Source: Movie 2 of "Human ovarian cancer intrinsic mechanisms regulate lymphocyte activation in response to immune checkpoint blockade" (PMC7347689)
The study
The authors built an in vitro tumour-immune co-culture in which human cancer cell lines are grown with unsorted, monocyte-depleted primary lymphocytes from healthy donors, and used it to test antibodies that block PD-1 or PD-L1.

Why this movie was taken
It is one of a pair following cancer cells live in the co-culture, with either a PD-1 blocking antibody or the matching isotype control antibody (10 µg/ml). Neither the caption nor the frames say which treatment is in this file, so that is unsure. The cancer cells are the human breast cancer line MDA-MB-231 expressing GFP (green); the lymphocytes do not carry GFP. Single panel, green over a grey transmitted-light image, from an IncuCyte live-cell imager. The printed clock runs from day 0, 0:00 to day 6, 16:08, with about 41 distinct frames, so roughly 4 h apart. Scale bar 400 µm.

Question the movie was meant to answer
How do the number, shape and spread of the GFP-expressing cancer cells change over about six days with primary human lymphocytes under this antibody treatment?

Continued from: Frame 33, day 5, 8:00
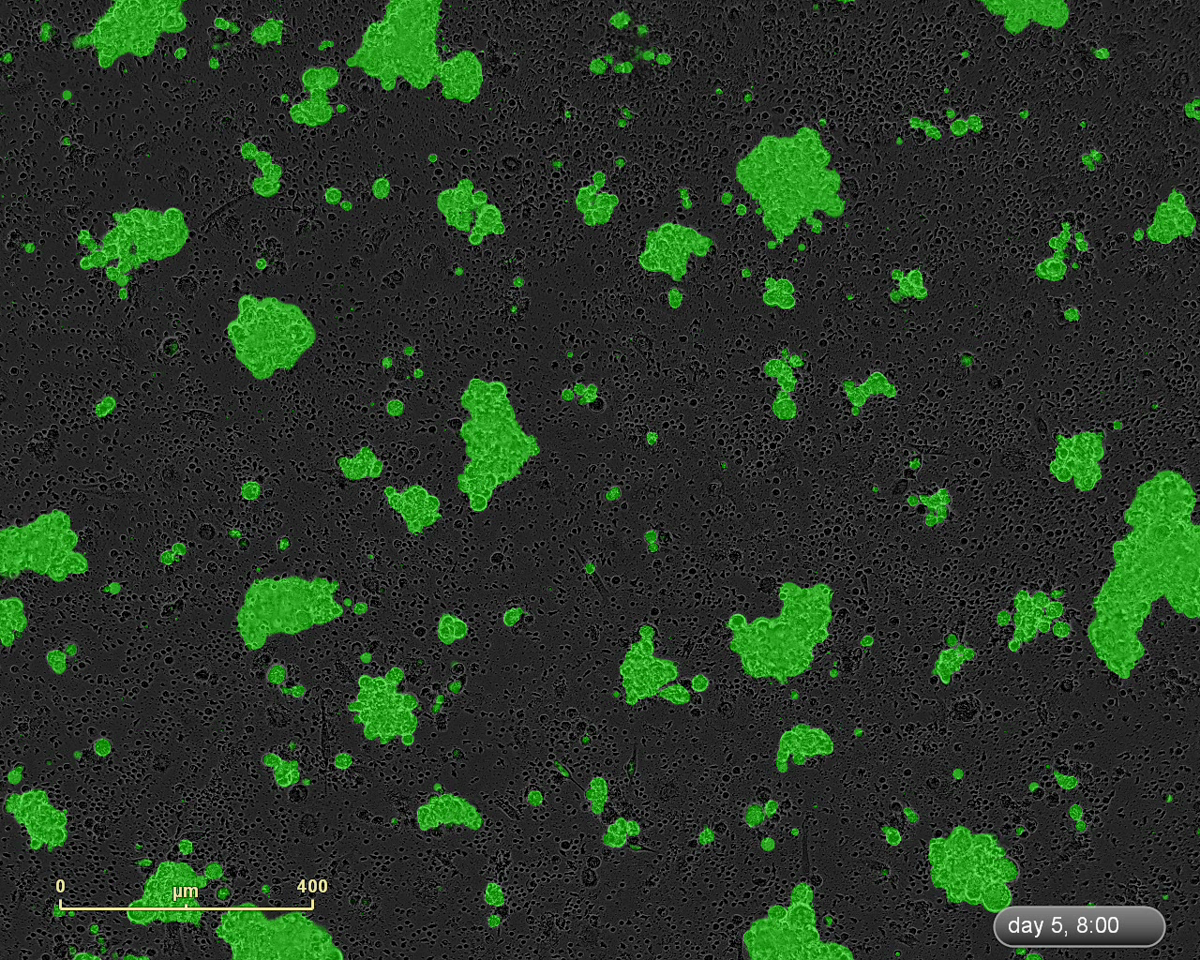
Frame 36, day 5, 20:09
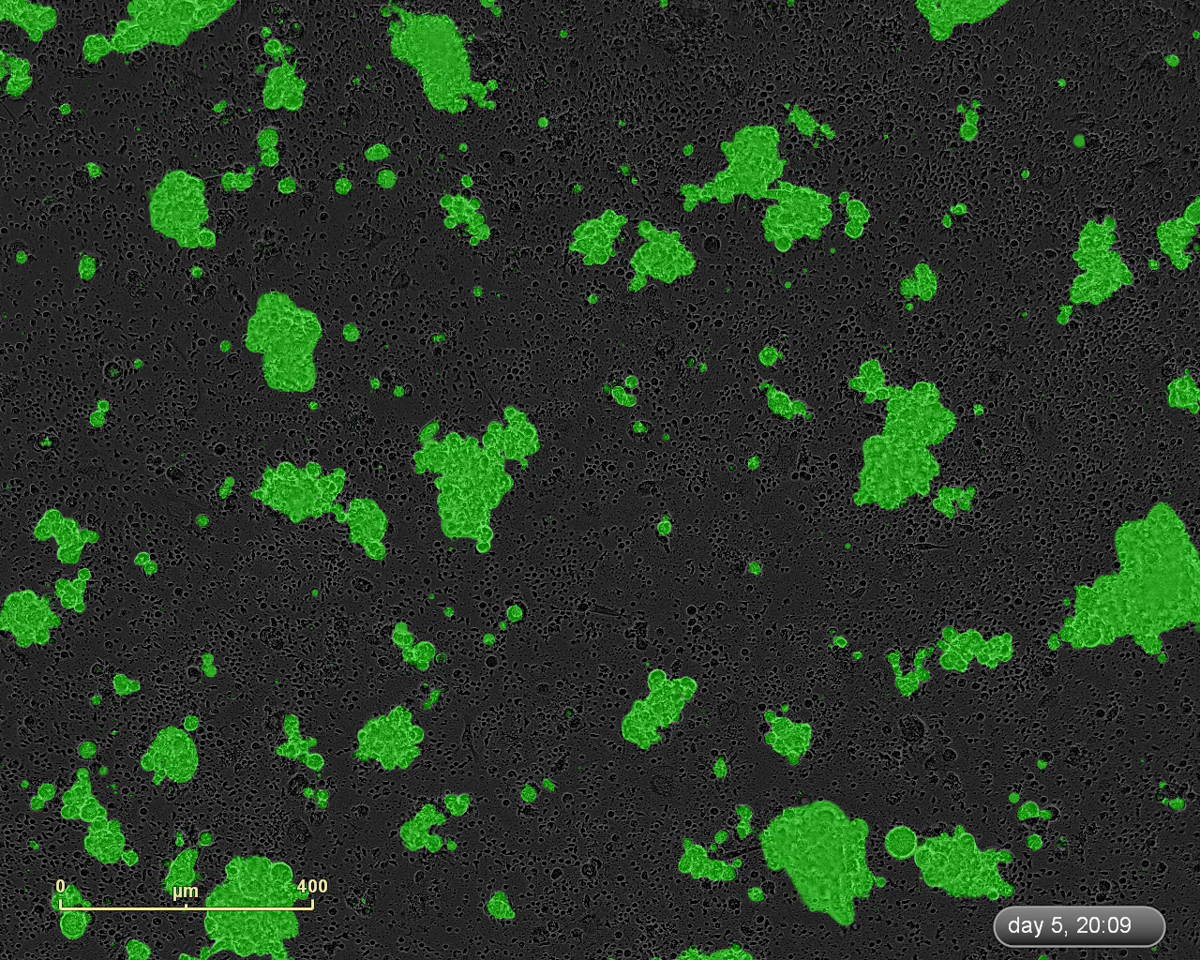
Tumour aggregates are fusing and splitting at the same time, so adhesion and tension keep redistributing cells without settling them into lasting spheroids. The upper-right mass became two-lobed by 16:08 and is now two bodies joined by little more than a narrow contact, while the large fringed aggregate at the upper left has compacted into an oval about 125 µm long. The central mass joined a neighbour by 12:01, straightened, then gained a side arm. The right-edge arch has filled into a wedge, its lower limb having swung outward first. The lower-right crescent has probably moved some 350 µm and taken up other cells; a granular GFP-negative cell below it shifted far less, supporting loose attachment of the aggregates.

The round body, about 50 µm wide, that sat on a lower-right aggregate at 16:08 now stands free. If it is the earlier 45 µm body, its joining was only temporary.

GFP-covered area has edged up to its highest value so far, so the tumour is not shrinking yet. Enlarged lymphocytes of 8–12 µm are now about three times as common as in the first two days, probably activated blasts. They stay dispersed rather than massed on aggregates, so the splitting cannot be credited to immune attack.

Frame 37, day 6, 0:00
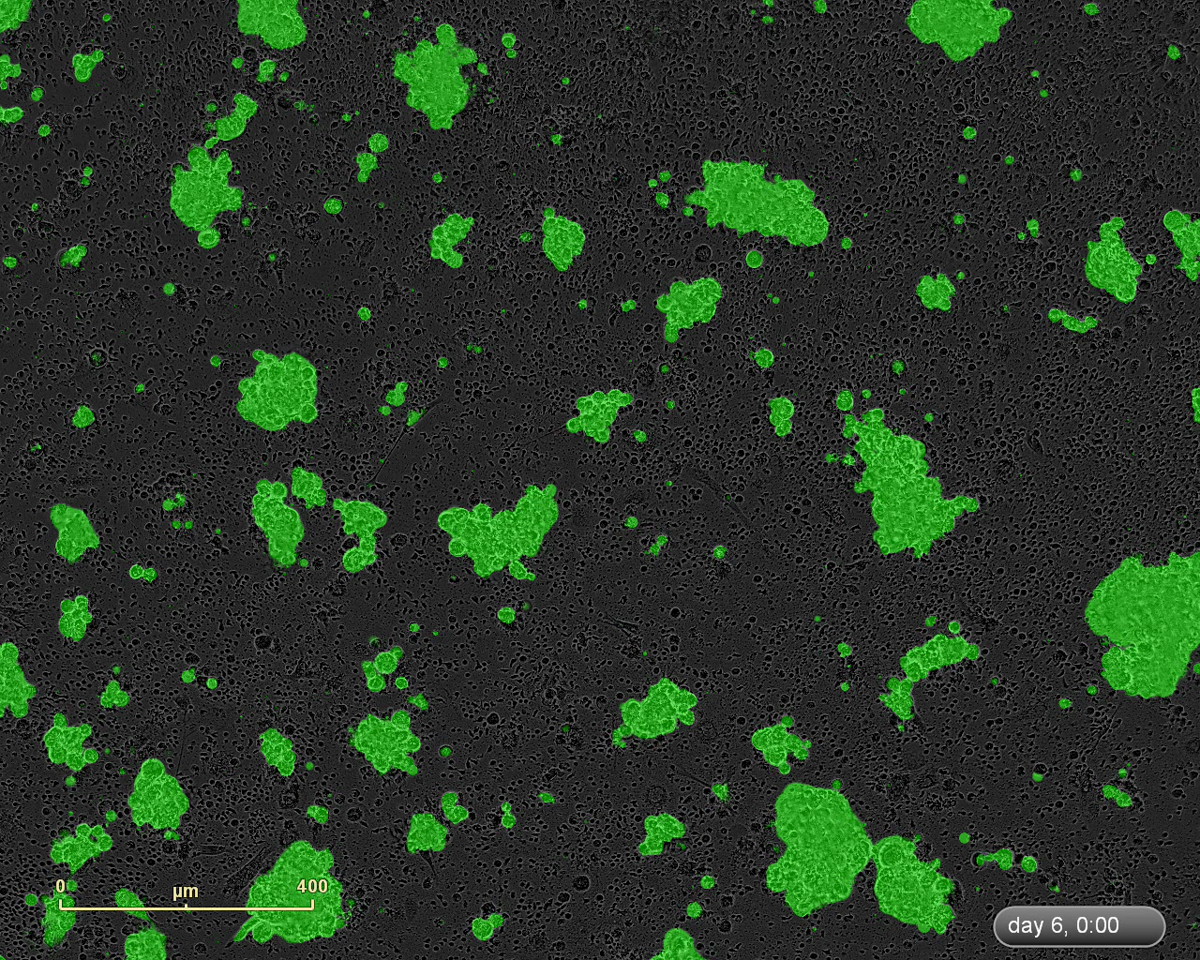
Contact between tumour aggregates is being restored as often as lost, so cell-cell adhesion still outlasts many apparent breaks. The upper-right pair, joined only narrowly at 20:09, is probably now one body about 220 µm long; the separation I described was incomplete and has reversed. The side arm of the central mass has thickened into a broad lobe, while the right-edge wedge has rounded into a notched block. The waisted body at the left has shortened from about 160 to 125 µm, with bulging cells replacing its smooth margin, so compaction need not leave a smooth surface. At lower right, the large round body is probably back on its aggregate, which now touches the bigger mass. The pair left of centre, in contrast, has probably broken into three groups.

A small GFP-positive body sits along a thin process about 170 µm long, either a stretched tumour cell or one resting on a GFP-negative spindle.

One large aggregate at the upper left now has small GFP-positive fragments and dark granular cells along one flank, a possible sign of local tumour cell damage. Elsewhere lymphocytes stay dispersed, though more are enlarged and they lie slightly denser than on day 5. GFP-covered area has barely changed, so net killing remains unproven.

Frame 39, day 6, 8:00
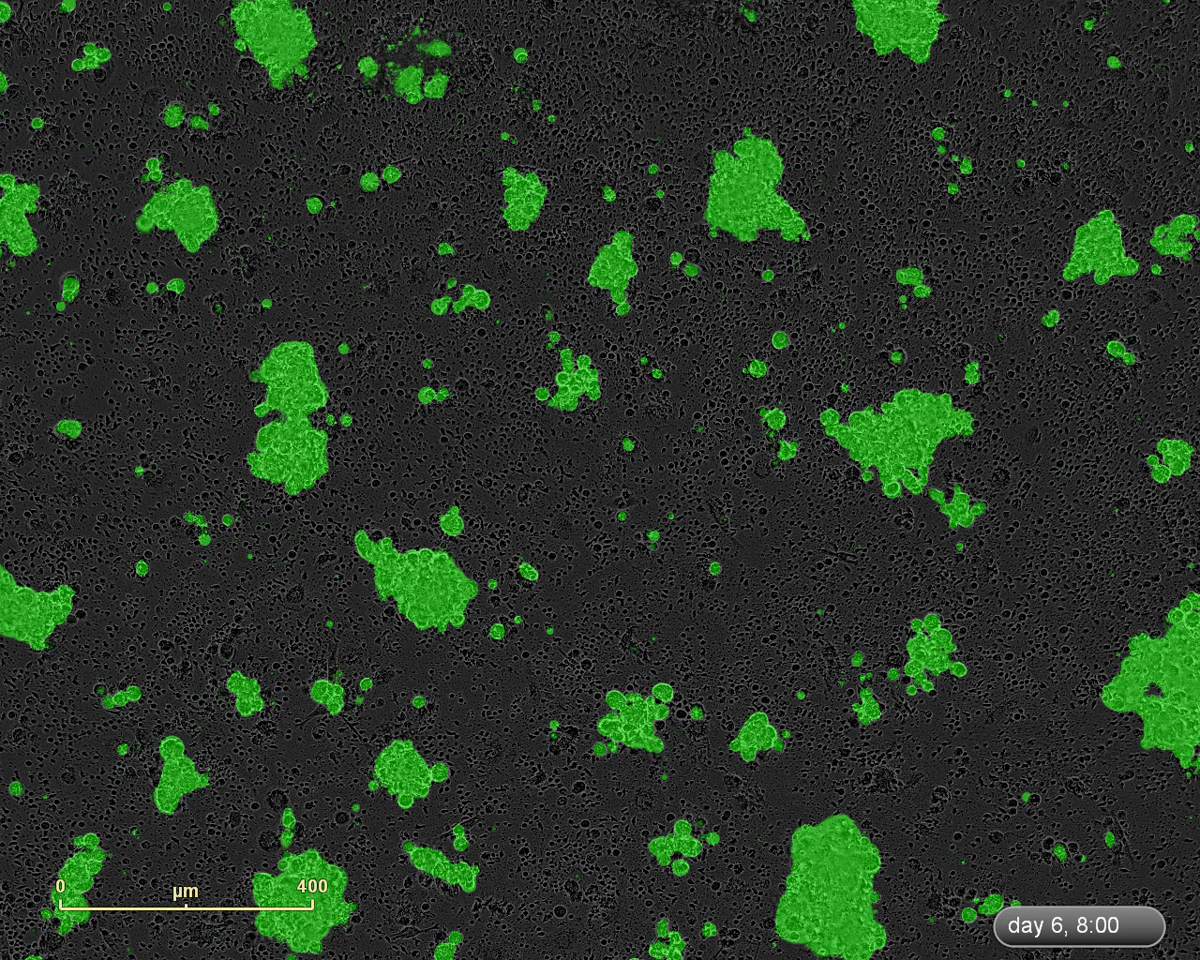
Tumour aggregates are mostly fusing again, and one may be breaking down. The touching lower-right pair had merged by 4:01 and is now a compact block at least 225 µm long, so tension followed adhesion within hours. The rounded body at the left has probably taken up a neighbouring group, forming a two-lobed mass about 240 µm long. The central mass gained a beaded arm, probably from another neighbour, then drew most of it in. Contraction is uneven: the right-edge mass, filled at 0:00, now has a gap and a looser, bulging margin.

At the upper left, where a large aggregate with a fragmenting flank stood, four blurred GFP-positive pieces lie among fine specks, with dark granules and small unlabelled cells around them. This is the strongest candidate so far for tumour cell disintegration, possibly immune, but the aggregate may instead have slid some 200 µm to one side, where a similar tapered mass lies, shedding these pieces. Unlabelled cells are only slightly more crowded there than elsewhere.

GFP-covered area has dropped by about a tenth since 0:00, the first clear fall. Local breakdown could contribute, but compaction and drift across the field's edges could too, so immune killing is unproven.

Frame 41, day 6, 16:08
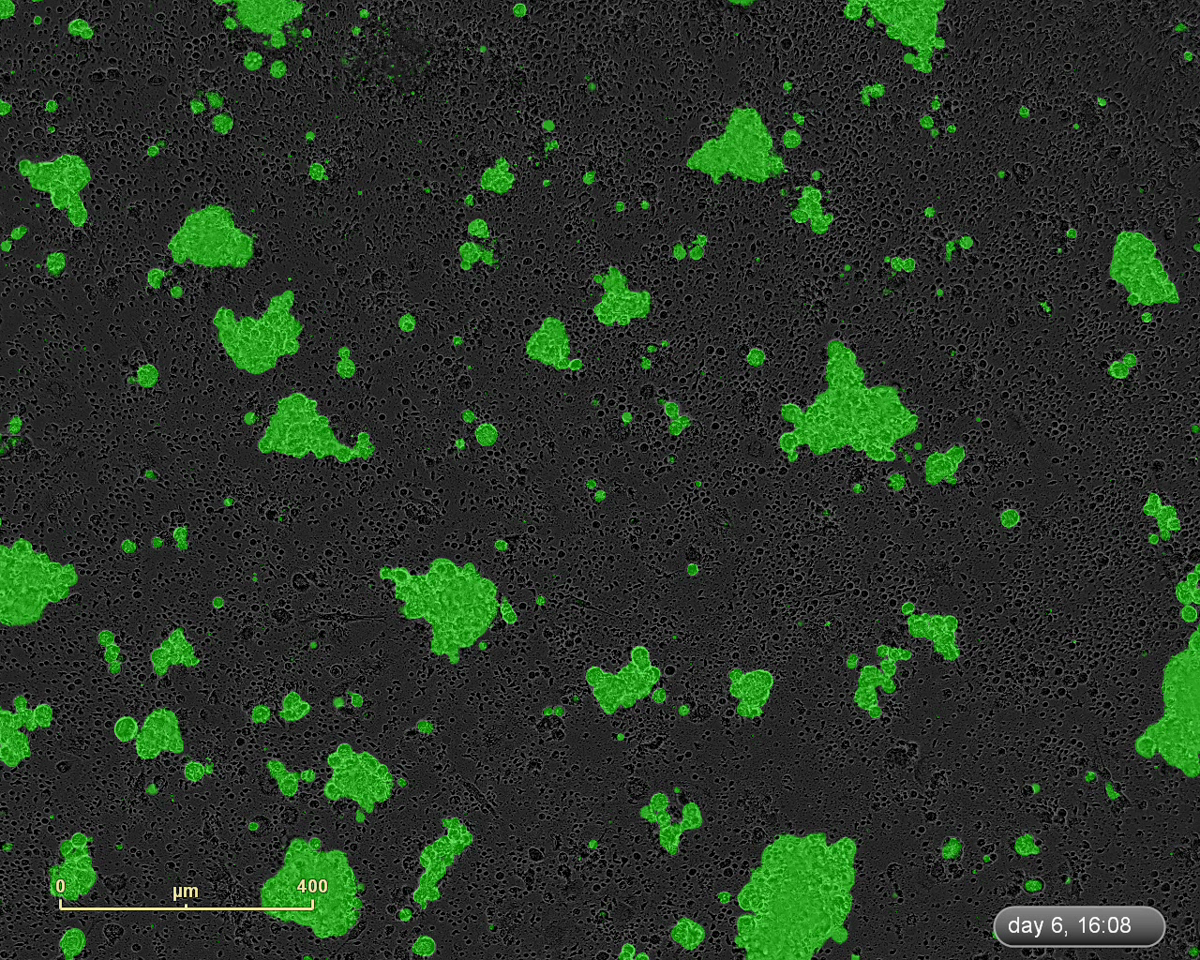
Tumour aggregates are still exchanging pieces at the end of the movie, so six days of adhesion and contraction have produced no stable spheroids. The two-lobed mass at the left came apart at its waist by 12:01, and its halves then became ragged and tailed, so the uptake I described at 8:00 was only a weak contact. The upper-right pair did the reverse, touching at 12:01 and probably compacting into one body about 130 µm long. The upper-central mass probably shed its side arm, while the right-edge gap closed before that mass partly left view.

At the upper left, the blurred GFP-positive pieces dwindled in two steps: at 12:01 a few small ones remained among many specks, and by 16:08 only specks lie over a dark granular patch. This strengthens the case for local tumour cell breakdown, although some pieces may have drifted away; the cause is not visible.

GFP-covered area is now about a fifth below its day 5 peak, although it is still well above the start and large aggregates persist. Around them the lymphocytes have changed: cells of 8–12 µm are more than three times as common as in the first two days, and unlabelled round cells are about a fifth denser than at the start of day 3, as expected of activation and expansion. Late tumour decline with late lymphocyte activation fits immune attack, but neither proves the cause, and this movie alone cannot reveal the antibody.

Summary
GFP-expressing MDA-MB-231 cells share the dish with unrelated donor lymphocytes, which could attack through foreign HLA or NK recognition; PD-1/PD-L1 signalling may restrain T cells. The tumour first grows and gathers, then stalls, and finally declines somewhat. At day 0, 0:00 its cells are singles, small clusters and some spindles. Larger groups appear from about 12 h, and by day 2, 12:01 clumps join clumps, reaching 230–300 µm, while GFP-covered area has doubled. From then until late day 5 the area holds nearly level. Adhesion probably joins groups and cortical tension compacts them, but weak contacts tear and drift moves groups together or apart, so the aggregates never become lasting spheroids. On day 6 the area falls by about a fifth, and one upper-left aggregate may have disintegrated.

Lymphocytes stayed dispersed, without large clumps or general massing on tumour. They did change: unlabelled round cells of 8–12 µm became gradually commoner from day 3 and more than tripled by the end, probably activated blasts.

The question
The movie answers this partly. Separate GFP-positive objects fell to about half and became much larger (compare day 0, 0:00 with day 3, 4:01 and day 6, 16:08). True cell number is unresolved, because stacking and drift across the field edges hide gains and losses, but doubling of area by day 2, 12:01 despite rounding means net growth. The later plateau could be slower division, killing balancing division, or stacking. Mixed spindles and rounded cells became compact or lobed aggregates separated by wide gaps, with only occasional flattened cells later.

The paired movie starts at the same covered area, also clumps, but climbs to about 20% of the field against 13% here and holds near 19% on day 6; its enlarged lymphocytes do not increase. Tumour growth is therefore weaker, and lymphocyte change stronger, in this movie. That is what PD-1 blockade would be expected to do, so this is probably the blocked culture, but neither file is labelled, each is one field, and inferring treatment from the result is circular.

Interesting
First, tumour growth stalls from about day 2, 12:01, before most of the lymphocyte enlargement, while the paired culture keeps growing. Released cytokines could slow division before cells are killed, or the larger lymphocytes could be a late sign of activation already under way. I am fairly sure of both trends and unsure of the link. Label dividing tumour cells, stain lymphocytes for CD25 and CD69, measure interferon-gamma daily, and add tumour-only cultures.

Second, rounded aggregation persisted in a line that lacks classical cadherins in other work (PMC2656544). Because it also occurs in the paired movie, it is not specific to this treatment. Other adhesion molecules, weak substrate grip or lymphocyte-derived signals could cause it. Compare tumour-only cultures, lymphocyte-conditioned medium, coated surfaces and integrin blockade. GFP-negative spindles, common at day 0 and sparse by days 5–6, need HLA typing, as some carried faint GFP.

Third, a large upper-left aggregate had fragments on its flank at day 6, 0:00; blurred pieces lay near its place at 8:00, a few remained at 12:01, and only specks over a granular patch at 16:08. This could be local tumour death, immune or otherwise, or the aggregate sliding away and leaving debris. Confidence in death is moderate for the pieces, low for the whole aggregate. Image every few minutes with caspase-3/7 and membrane-integrity dyes and labelled lymphocytes, with and without HLA or perforin blockade.

